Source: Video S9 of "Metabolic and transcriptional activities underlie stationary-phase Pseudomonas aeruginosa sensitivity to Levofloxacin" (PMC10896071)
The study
The authors grow the bacterium Pseudomonas aeruginosa to stationary phase, treat it with antibiotics, mainly the fluoroquinolone Levofloxacin (Levo, a DNA topoisomerase inhibitor), and follow the cells by time-lapse microscopy, survival counts and metabolic assays, with E. coli for comparison.

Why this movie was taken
It shows strain PA14 with recA deleted (recA encodes a key protein of the SOS DNA damage response), second biological replicate. Cells were grown for 16 h in succinate medium, then placed on a 1.5% agarose pad made from the culture's own cell-free spent medium plus 5 µg/mL Levo (about 15 times the wild-type MIC) and 16 µM propidium iodide. One panel: phase contrast (grey) merged with propidium iodide fluorescence (red, marks non-viable cells whose membrane lets the dye in). 63x objective, 37°C; one frame every 10 min for 24 h; printed clock in h:min, 00:00 to 24:00. Drug exposure starts at seeding, before the first frame. Scale bar 10 µm.

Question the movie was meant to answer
What happens to the shape, integrity and propidium iodide staining of cells lacking recA during Levo treatment, and when?

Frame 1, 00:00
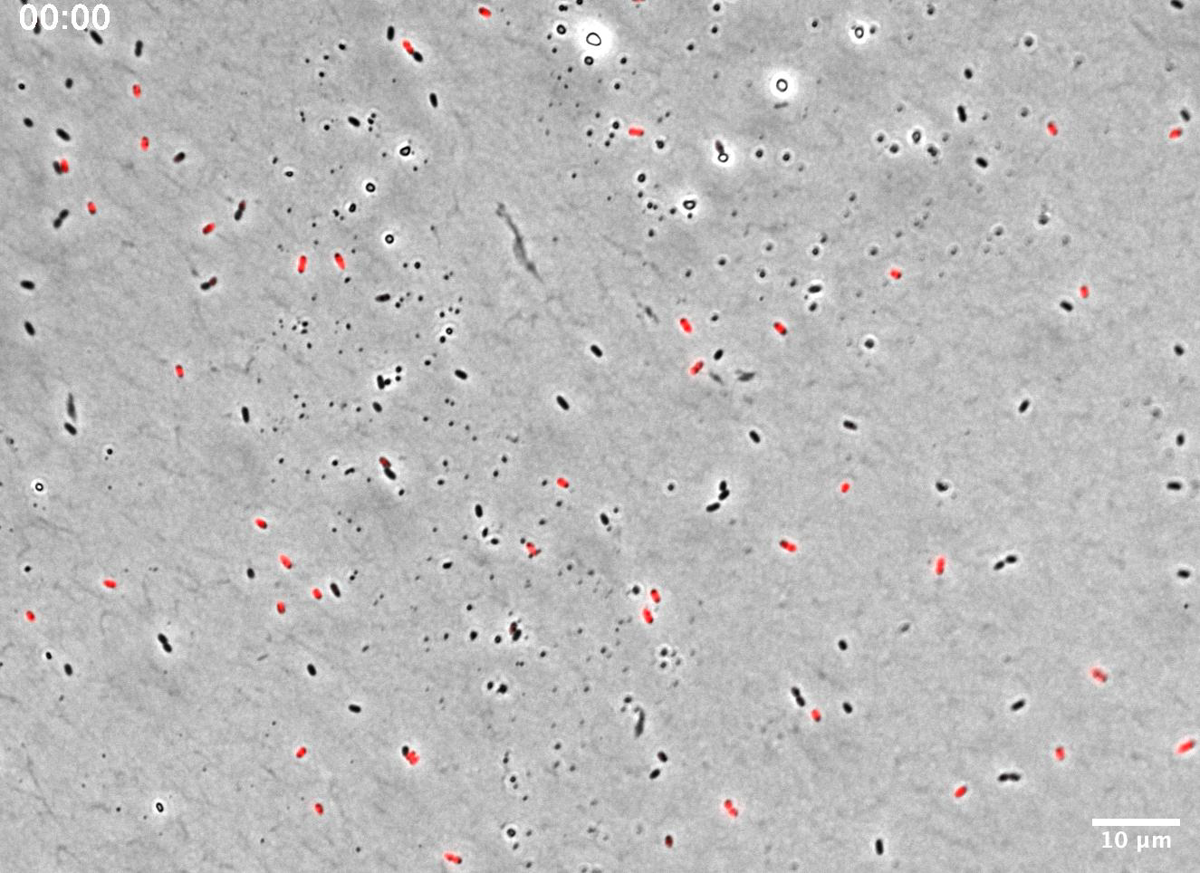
These are single *Pseudomonas aeruginosa* rods lacking RecA, held in their own spent medium, so they have little fuel for growth and probably little DNA replication under way. Levofloxacin traps gyrase and topoisomerase IV on cut DNA, and these complexes can become double-strand breaks. Normally RecA coats exposed single-stranded DNA, drives recombinational repair and triggers LexA self-cleavage, switching on the SOS genes. In *P. aeruginosa*, other work shows RecA also relieves repression of the pyocin genes, whose endolysin can burst the cell. This strain should lack all three responses, so the movie asks whether damaged cells still change shape, lyse or become permeable, and when.

At the start, the cells are short, compact rods about 1.5–2 µm long, typical of stationary phase, with no filaments. Most exclude propidium iodide and stay phase-dark, so their envelopes are intact and their cytoplasm dense, though this does not prove they can regrow. A substantial minority, perhaps a third, already take up the dye while keeping their rod shape. Some lie against unstained partners, so permeability was lost cell by cell. These deaths probably reflect starvation and the poor baseline viability of recA mutants; the drug exposure before imaging could contribute, but one frame cannot separate these. The many small round particles are probably not cells.

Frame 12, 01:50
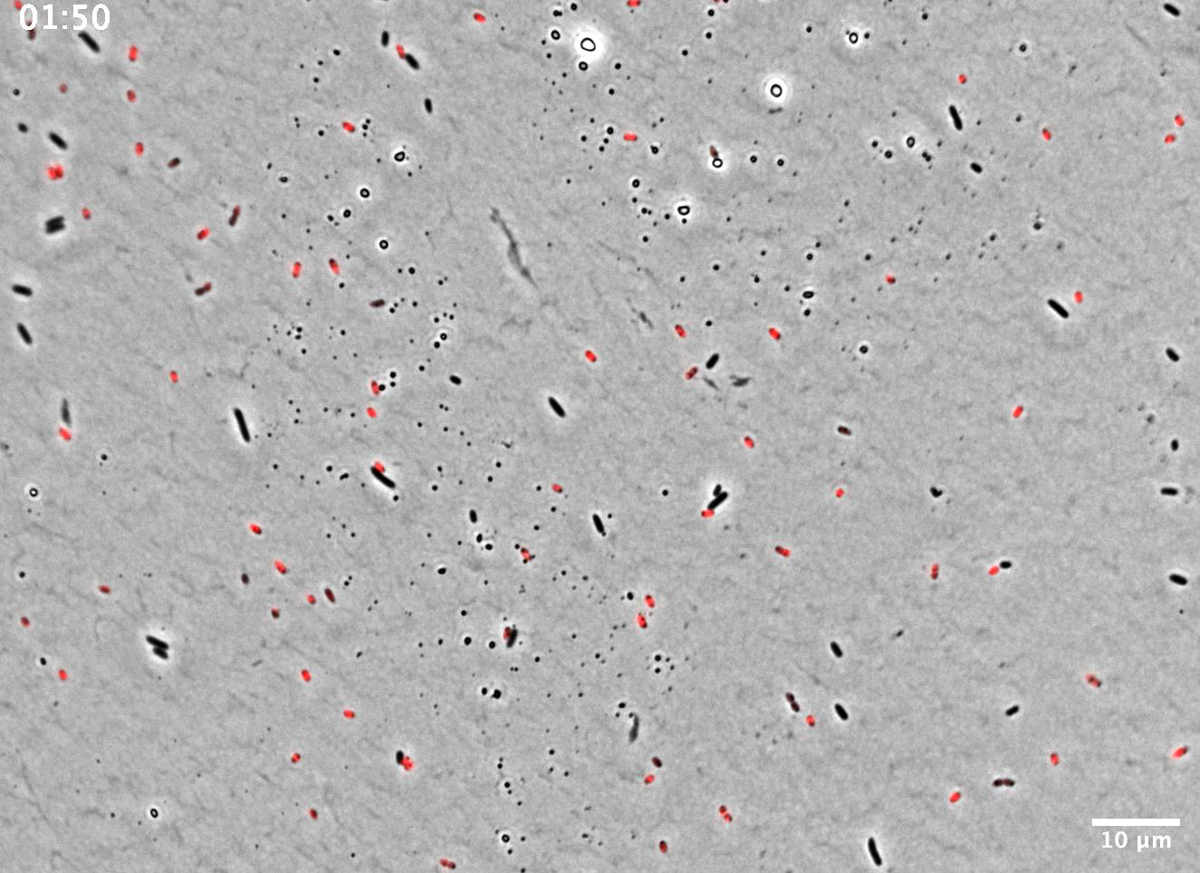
The surviving cells split into two fates within the first two hours: some resume growth, while a large share become permeable without growing. Nearly half of the rods that excluded propidium iodide at the start take it up in the first hour, about 28 of some 65, with a dozen or so already positive by 00:20. Very few follow between 01:00 and 01:50. The earliest may partly be dead cells still filling with dye, and the rest were probably failing at seeding or succumb soon after meeting fresh pad, drug and dye together. They are compact rods that had barely lengthened, so this wave does not depend on growth. They keep their rod outlines, so permeability comes without visible bursting, and growing cells lie directly beside stained ones.

Meanwhile, many of the remaining dye-excluding rods lengthen, the fastest from about 2 to just over 4 µm, and stay phase-dark, so their envelopes are intact and wall synthesis is active. This corrects my earlier emphasis on scarce fuel: spent medium plus fresh air on the pad evidently supports some growth. Since RecA is absent, this elongation cannot depend on the classical SOS response. A doubling in length could still be ordinary growth before division; if it continues, damaged or unsegregated chromosomes probably block septation. Fate is therefore decided cell by cell, probably by prior damage and energy reserves.

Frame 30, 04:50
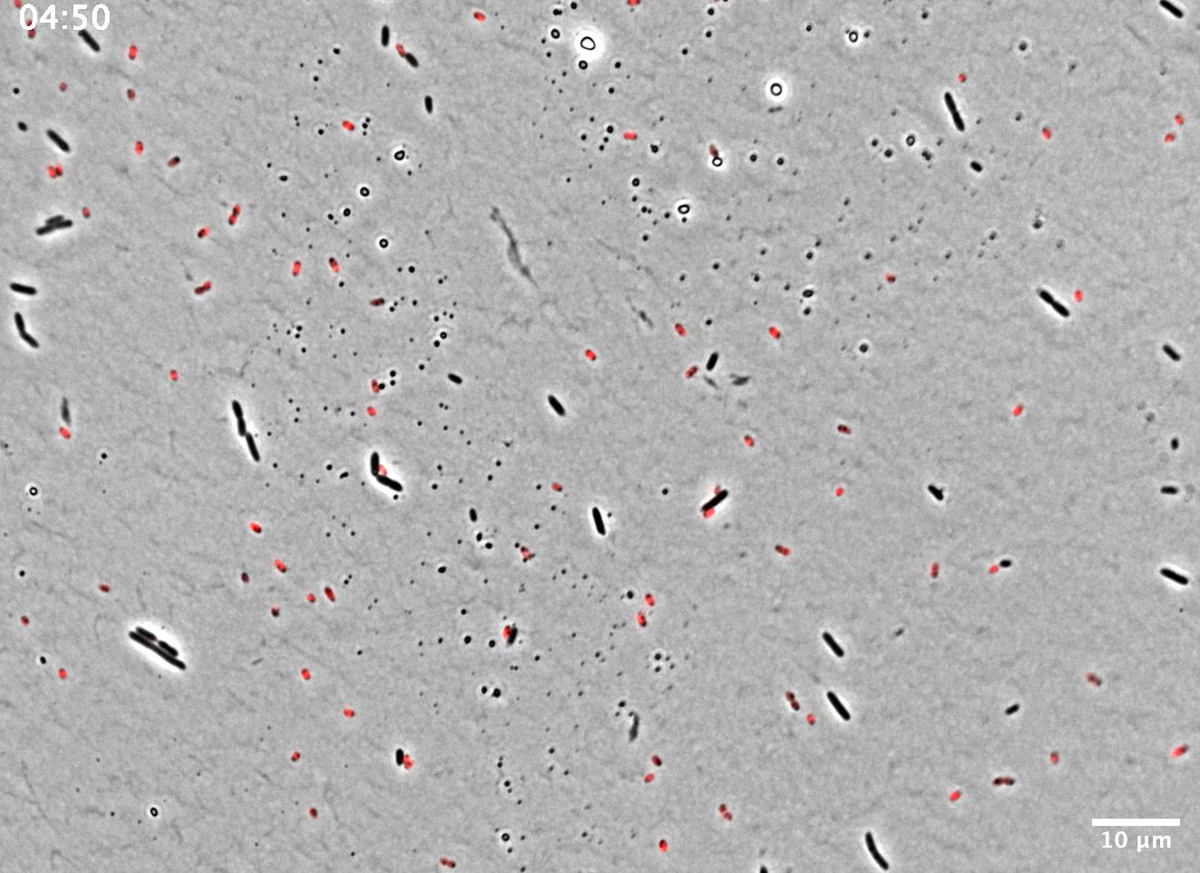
Several of the growing cells now divide, so lengthening under Levofloxacin does not simply lead to filaments. The rod that was about 4 µm long becomes an end-to-end pair of about 7.5 µm, with its junction visible by 02:50. Two other rods become angled pairs, one of them around a permeable neighbour, and a cell in the touching group below splits as well. This weakens my suggestion that damaged chromosomes would block septation, at least for a first division. Without RecA, these cells should not induce the SOS division inhibitor SulA, so division may go ahead despite damage, perhaps using chromosomes already copied before exposure; DNA content is not shown.

Growth is uneven and mostly brief. Many growing rods have reached their plateau by about 03:00 to 04:50, including the first pair, which gains little after 03:20, possibly because transcription or fuel is failing. By contrast, an unsplit rod in the touching group keeps extending and reaches about 7 µm. Some compact rods barely grow.

The growing cells stay phase-dark and dye-free. After the early wave of staining, new propidium iodide uptake falls to a few short cells, one lying against a growing rod, with no visible bursting.

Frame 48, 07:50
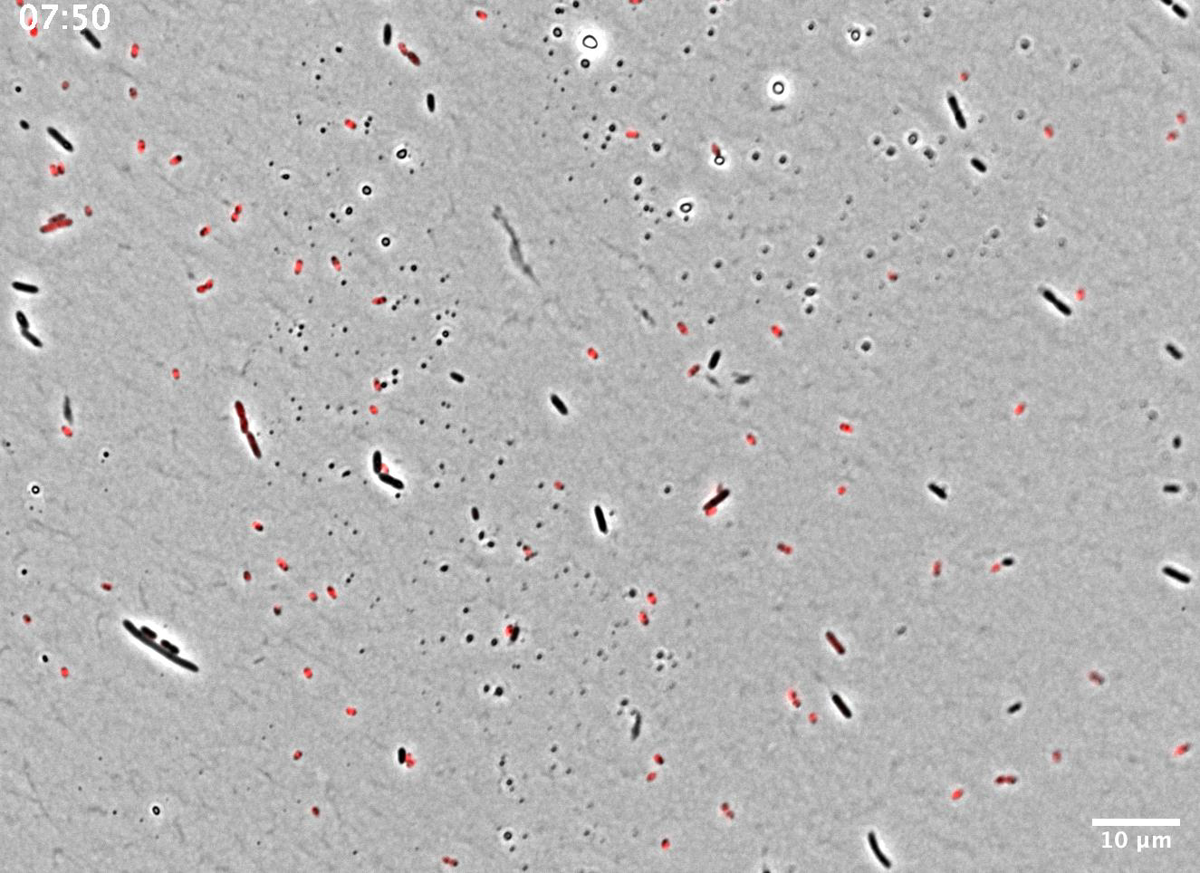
Membrane failure now reaches cells that had grown: the end-to-end daughters, already stalled, let in propidium iodide. The dye is faint in one daughter by about 05:50, present in both by 06:20, and slowly brightens to 07:50. Death may therefore begin as a small leak, perhaps after unrepaired breaks halt transcription and envelope upkeep. Early growth did not mean survival.

In other stalled rods a different sign comes before clear staining: the dense cytoplasm draws back from a pole, leaving a pale end inside the old cell outline. One rod's dense body shortens from 4.8 to about 4.1 µm while still dye-free, another's from 4.0 to 3.4 µm with dye just detectable from about 07:10. In E. coli, fluoroquinolones cause cytoplasmic condensation through small membrane defects that let cytoplasm out (PMC8055701), and the same probably happens here.

The longest rod extends to about 10 µm by 06:20, then plateaus undivided; it shows a pale pole at 06:50 that has refilled by 07:50, with no dye yet. Without RecA, its length suggests division can be blocked independently of SOS, perhaps by unsegregated DNA. A touching cluster stains between 07:20 and 07:50, and another grown rod from about 06:50. All keep their outlines, consistent with absence of RecA-dependent pyocin lysis, though other causes are possible. Meanwhile one compact rod, unchanged at 1.5 µm for over five hours, begins to lengthen, so growth can start late even in the drug.

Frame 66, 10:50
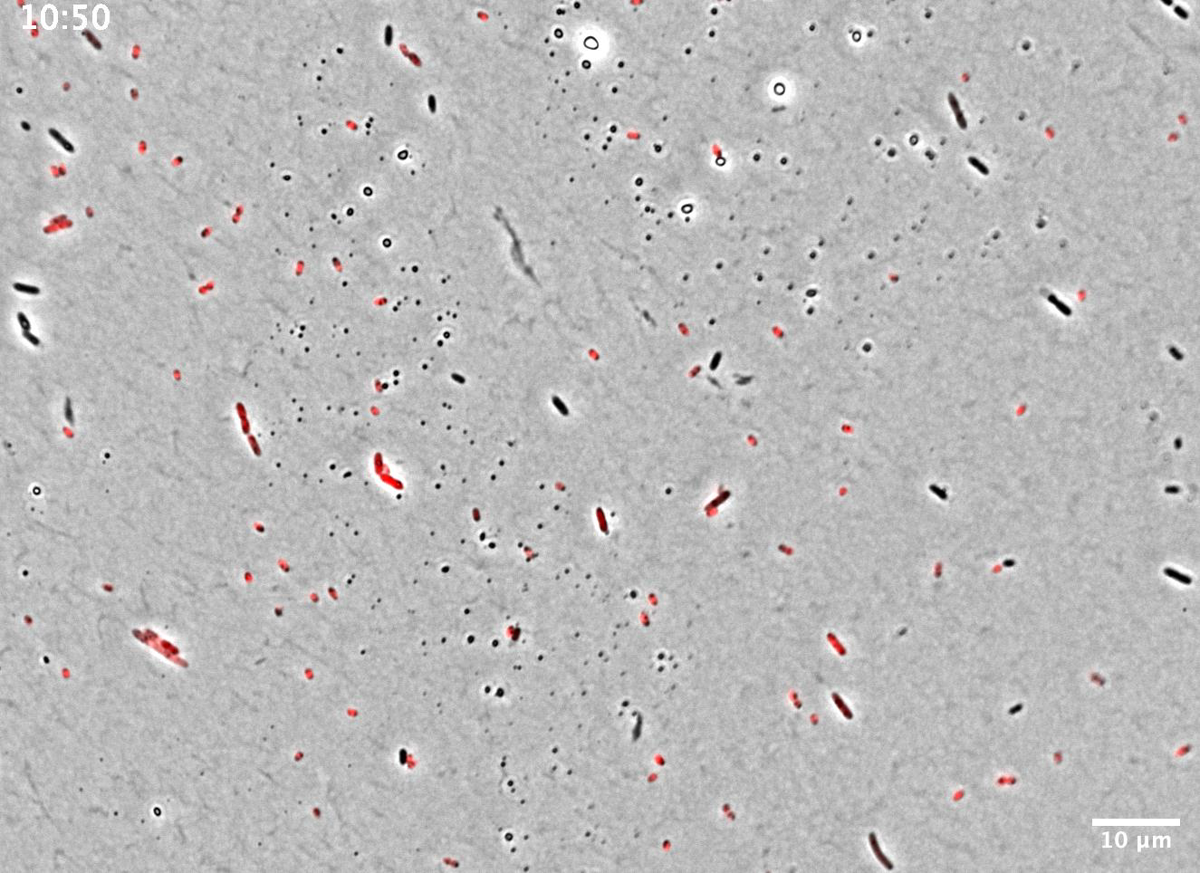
Death is now overtaking most of the cells that grew the most. The undivided 10 µm rod, dye-free at 07:50, is stained by 08:20; it then turns phase-pale and shortens to about 7.5 µm. It has probably lost turgor and soluble cytoplasm, so its stretched wall relaxes, yet the sacculus holds together without exploding. One short cell touching it holds out longer, staining only by about 09:20, so contact does not synchronise death. One angled pair also becomes permeable between 08:20 and 08:50, one daughter filling strongly before the other, and another elongated rod stains abruptly by 09:10.

Another route is stepwise. A rod whose dense cytoplasm had shrunk to 3.8 µm refills its outline to 4.7 µm and turns paler within one ten-minute interval, at 09:30, while still dye-free; dye appears only from about 10:00 and is clear by 10:50. The inner membrane has probably failed suddenly, letting the condensed cytoplasm swell or spread back to the poles. A 4.7 µm rod is at an earlier step: its dense body withdraws to 3.5 µm, leaving a visible pale end.

Growth alone does not decide death. A rod that had nearly doubled to 3.2 µm and a second angled pair still exclude the dye, although one daughter of that pair now has a phase-light spot, perhaps also condensation. Many rods that died in the first hour had barely grown. The late-starting compact rod keeps lengthening, to nearly 3 µm. Exclusion of dye does not prove any of these can recover.

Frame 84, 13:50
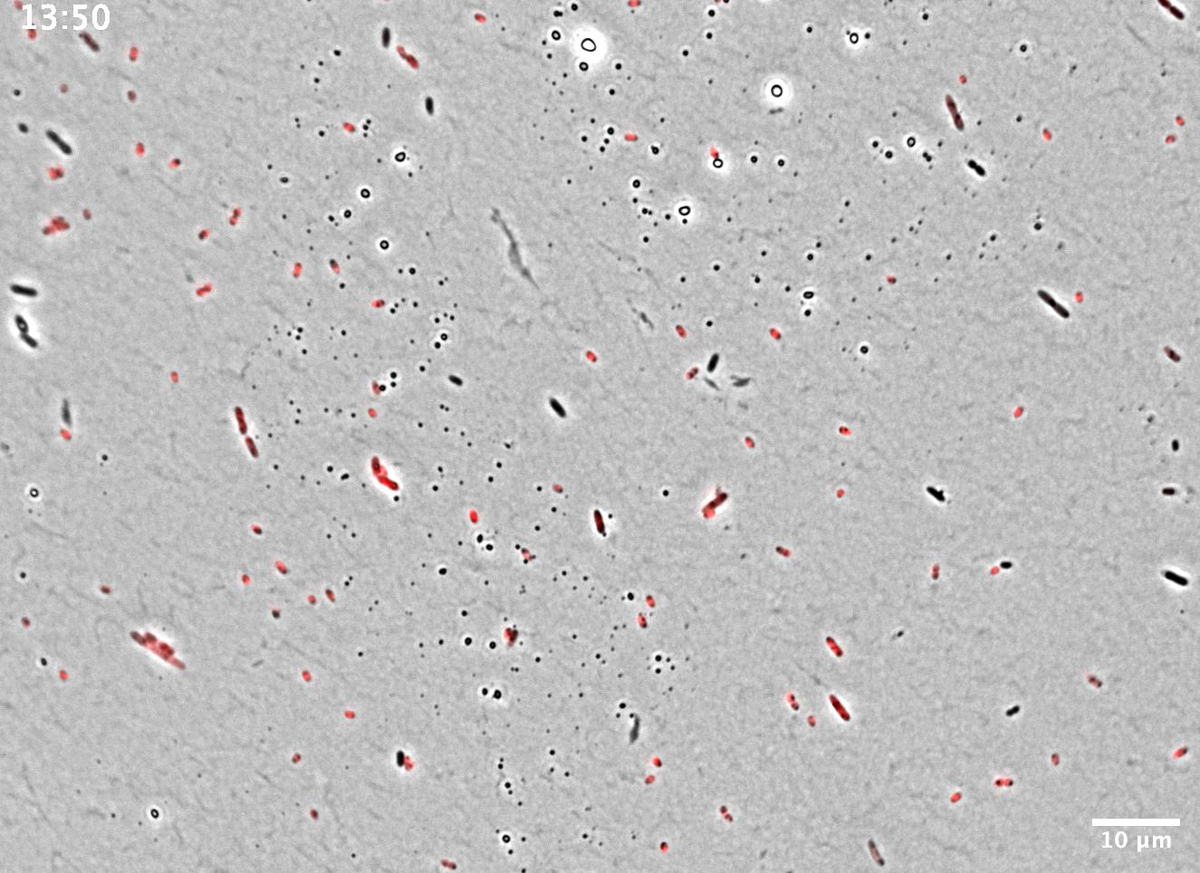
The wave of death slows to scattered failures, and losing the permeability barrier proves separable from losing cell contents. A curved rod near the lower margin, about 5 µm long and faintly stained since shortly after 09:00, stays phase-dark until about 12:10. By 12:30 it has turned pale, and by 13:30 it has shortened to roughly 3.3 µm. The envelope therefore probably leaked small molecules such as the dye first, then gave way enough to release bulk cytoplasm and turgor, leaving a shrunken sacculus rather than a burst. Other stained elongated rods brighten yet remain dense, so this second step is not inevitable.

The rod whose dense cytoplasm had withdrawn to about 3.2 µm refills its old 4.6 µm outline between 12:30 and 12:40 and becomes paler. This is not growth: the jump comes within ten minutes and the pale end of the cell was visible beforehand. Its condensed cytoplasm has probably spread back through the envelope as the inner membrane failed, although hardly any dye has entered yet.

True late growth does occur in the compact rod that started after about 06:00. It reaches about 3 µm with a mid-cell constriction by 11:30, showing that division can begin late in the drug, and then its dense body shrinks to about 2.5 µm by 13:50. Two shorter cells also become clearly positive. One elongated rod that stained abruptly at 09:10 loses more than a third of its propidium iodide signal from its peak while staying dense, which could mean that its DNA is being degraded.

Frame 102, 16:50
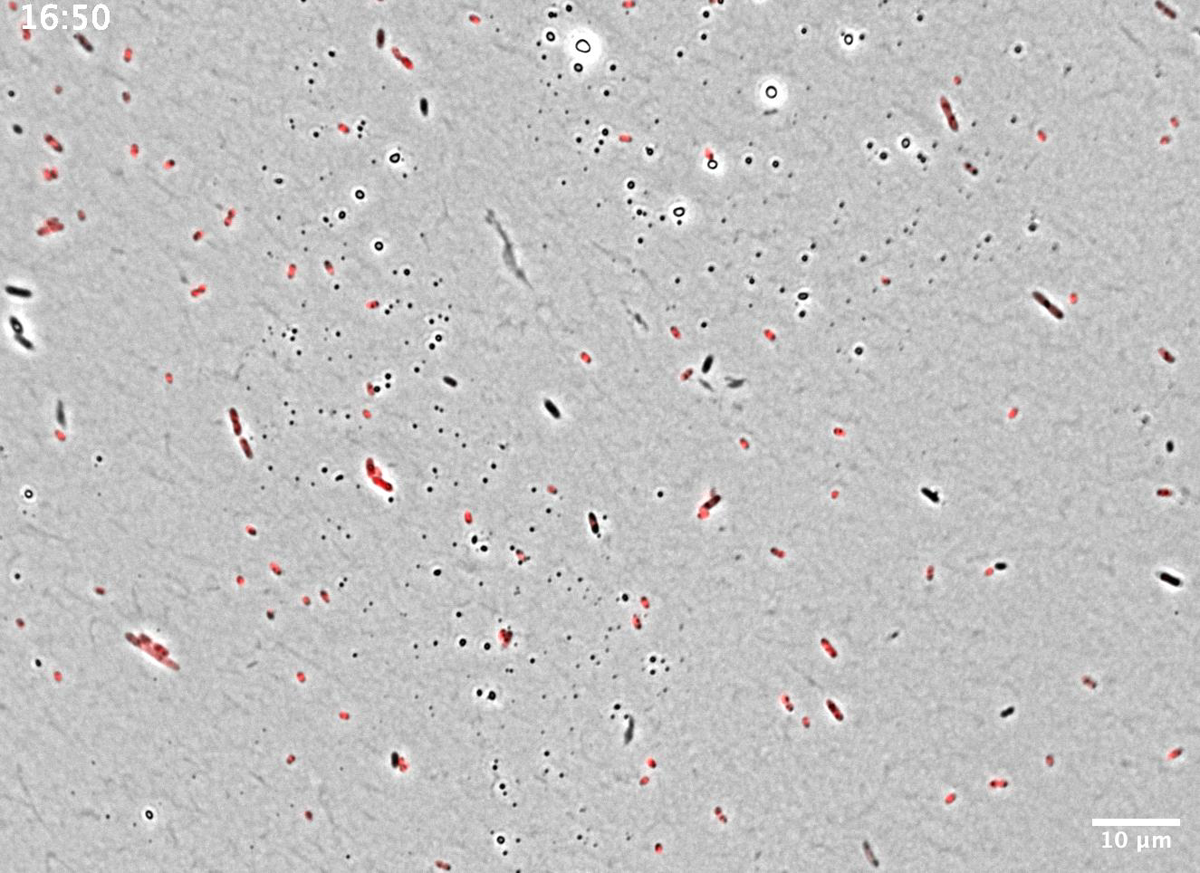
Late deaths continue one by one, and the true late grower gives the clearest sequence. Its dense body, condensed to about 2.4 µm, re-expands to 3.0 µm and turns paler at 14:30 without dye. Propidium iodide enters by 14:50, and at about 16:00 the cell shortens within one interval to roughly 2 µm and loses half its dye signal. Condensation, inner-membrane failure, dye entry and collapse thus follow in order within about three hours. This cell had begun growing some six hours into exposure, so late growth is no guarantee of survival.

The long rod whose cytoplasm had refilled its outline by 12:40 stains only gradually, from about 14:00, and is clearly positive by 16:50 without shortening, so the same steps can be far apart. Another elongated rod stains by 14:20 and shortens from nearly 4 to about 2.6 µm, and an already-stained rod shrinks from 3.5 to about 3 µm at about 15:00. Their envelopes probably lost turgor and bulk cytoplasm; none visibly bursts. At the right edge a dense rod's cytoplasm withdraws from 3.3 to 2.8 µm while still almost dye-free, an early warning rather than stable survival.

A compact cell nearby also stains, so low growth does not protect reliably. The dense rod that was losing dye is now left with only a small central spot, although its phase density is unchanged; loss of DNA is the likeliest reading, since long-dead cells fade far less over the same hours.

